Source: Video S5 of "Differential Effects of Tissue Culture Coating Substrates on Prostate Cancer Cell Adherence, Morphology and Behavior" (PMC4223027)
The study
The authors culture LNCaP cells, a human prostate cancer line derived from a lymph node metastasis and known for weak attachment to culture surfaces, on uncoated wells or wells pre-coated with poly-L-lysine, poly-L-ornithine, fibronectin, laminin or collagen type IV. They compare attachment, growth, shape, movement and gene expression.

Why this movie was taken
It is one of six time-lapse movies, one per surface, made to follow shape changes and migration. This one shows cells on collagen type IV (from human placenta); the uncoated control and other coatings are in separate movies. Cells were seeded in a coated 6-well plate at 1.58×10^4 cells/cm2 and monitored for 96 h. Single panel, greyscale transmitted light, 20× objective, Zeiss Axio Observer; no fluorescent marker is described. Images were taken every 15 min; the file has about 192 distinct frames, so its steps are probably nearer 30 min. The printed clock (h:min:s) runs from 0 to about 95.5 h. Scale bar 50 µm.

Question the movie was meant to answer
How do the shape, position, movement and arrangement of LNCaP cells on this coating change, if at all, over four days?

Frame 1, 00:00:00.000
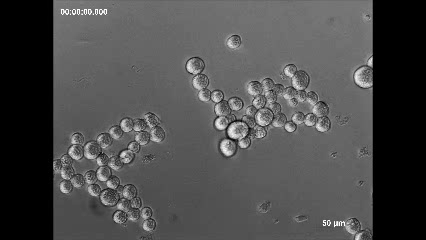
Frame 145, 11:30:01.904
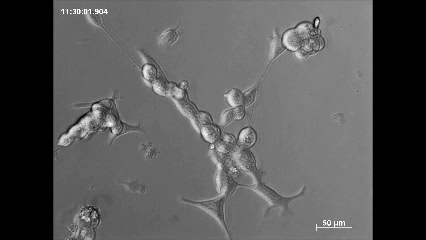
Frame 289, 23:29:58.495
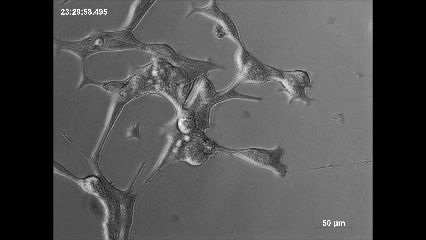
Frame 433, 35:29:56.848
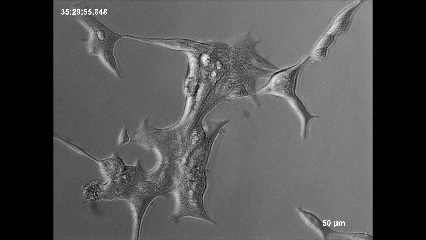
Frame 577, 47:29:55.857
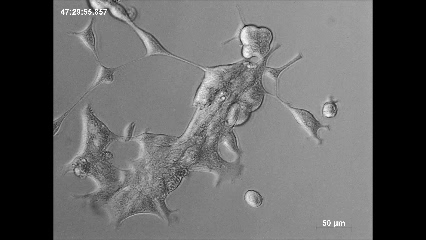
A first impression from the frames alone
Beaded thread left behind by a migrating cell persists for hours. Seen: a departing cell draws out a straight thread about 150 µm long with spaced beads. After the cell leaves by 21 h, a dotted remnant remains through about 26.5 h. Known: retraction fibres of other migrating cells can carry migrasomes, which are vesicles that stay on the substrate and can be taken up by later cells. Inference: the beads could be migrasomes. Pearling of a tensed membrane tube, or matrix debris lined up on a fibre, would look the same at this resolution.

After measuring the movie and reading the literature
Beaded thread is probably a taut cell tether
In one event, a cell crawling away from its neighbours pulled out a thin beaded thread that swung from side to side for hours and then vanished within half an hour as the remaining cell sprang back, which fits a stretched link between cells better than a trail stuck to the dish.

What cannot be shown comes first. This is one unlabelled thread at 30-min steps. There is no height information and no TSPAN4 or actin label, and the far end leaves the frame. A test of continuity also went partly against the simplest account: the stretch beside the left cell is undetectable or weak in five consecutive images, frames 283-307, before returning. It may have thinned, left focus or briefly detached.

The first reader's thread and beads are real. At frames 151-169 a cell leaves its group and its tail thins into a thread. A line detector finds it in 25 of 25 images up to frame 331 and in 0 of 3 afterwards. It is at least about 140 um long and lasts by the clock from about 12 h to 27 h.

'Left behind' does not hold. A retraction fibre stuck to the dish should keep its place. This thread moves sideways in 8 of 24 steps, once by about 35 um, while a debris mote stays within 0.3 px. After the cell leaves the field the thread still runs to or nearly to the frame edge. It vanishes in one step as the left cell's tip falls back about 63 um, and nothing remains in its place. The larger beads shift along it during frames 229-253, with identity inferred. They may be swellings, cargo or debris.

One similar thread each was seen on fibronectin, laminin and uncoated plastic, 3 of 5 other movies. On fibronectin the line was found in 13 of 13 images, shifted sideways, and was lost at the next. So sudden loss was seen in 2 of 2 threads followed to the end, and recoil measured in 1. This is not specific to collagen IV; how common it is was not counted. A speck left on fibronectin is one ambiguous case.

The source passages, Figs 4-6 and Table S1 do not mention such threads. The nearest paper opened reports LNCaP nanotubes, including one filmed as a cell separated from its neighbour. What is left as new is minor detail.

Verdict: observation partly confirmed; migrasome trail not supported. A largely substrate-free tether between separating cells is about 85% likely for this thread, a known kind of structure in these cells. Whether it is an open nanotube, and what the beads are, is untested. Actin and TSPAN4 imaging in z every few seconds, with both ends in view, would decide.

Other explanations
1) Substrate-bound retraction fibre with migrasomes, as proposed: predicts a fixed track and beads that stay. Against: sideways motion in 8 of 24 steps, beads shift, nothing left at 337-349. The decisive marker test (TSPAN4) cannot be run on this movie. About 5%; migrasome-like swellings on a free tether are not excluded.
2) Partly detached thread, free or loosely held at the left end for frames 283-307: the weak proximal stretch fits; the later straight pivot with the left leg and recoil argue against permanent detachment. About 5%, and compatible with an earlier tether.
3) Cytokinetic bridge: no division seen at frames 139-187; an earlier one cannot be excluded. About 4%.
4) Matrix or debris fibre: no fibre seen before the cell separates. About 1%. Debris as the beads stays possible.
5) Pearling or swellings explain beads, not the thread: swellings can move on pulled tubes, but without TSPAN4 last about 29-73 s; 30-min sampling cannot test this.
6) Imaging artefact: rejected for the thread, partly true of the finest dots.

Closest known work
Nearest: PMC6534589 (passages opened): LNCaP tunnelling nanotubes, 16.9-110.8 um, seen by F-actin and bright field; live imaging of serum-stripped LNCaP shows one forming as a cell separates from its neighbour. Same line and same mode of formation. Left as new here: only detail from single unlabelled threads (sideways sweep, bead shift, recoil at loss, occurrence on several coatings); no new principle. PMC11762852 (passages opened): TNTs/cell bridges in prostate cancer cells with organelle traffic. PMC13237313 (passages opened): review of dislodgement and protrusion. PMC9950420 (passages opened): migrasomes on substrate retraction fibres, mobile swellings on pulled tubes. PMC9806176 (passages opened): freely hovering urothelial TNTs. PMC7018976 (abstract opening only): beaded nanotube model. One search found no LNCaP migrasome paper.

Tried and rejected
Fixed trail: rejected by sideways sweep against a fixed mote. Drift: rejected in the main movie. Residual beads after loss: none in the main movie; one ambiguous speck on fibronectin. Continuous left attachment: tested and failed in 5 images. Bead growth: not measurable at about 1.4 um per pixel and 30 min. Automatic bead tracking: identity ambiguous outside frames 229-253. Fibronectin drift check: registration failed in several frames, so used only for 66-68. Beads on PLL and PLO: none clear in the areas checked.

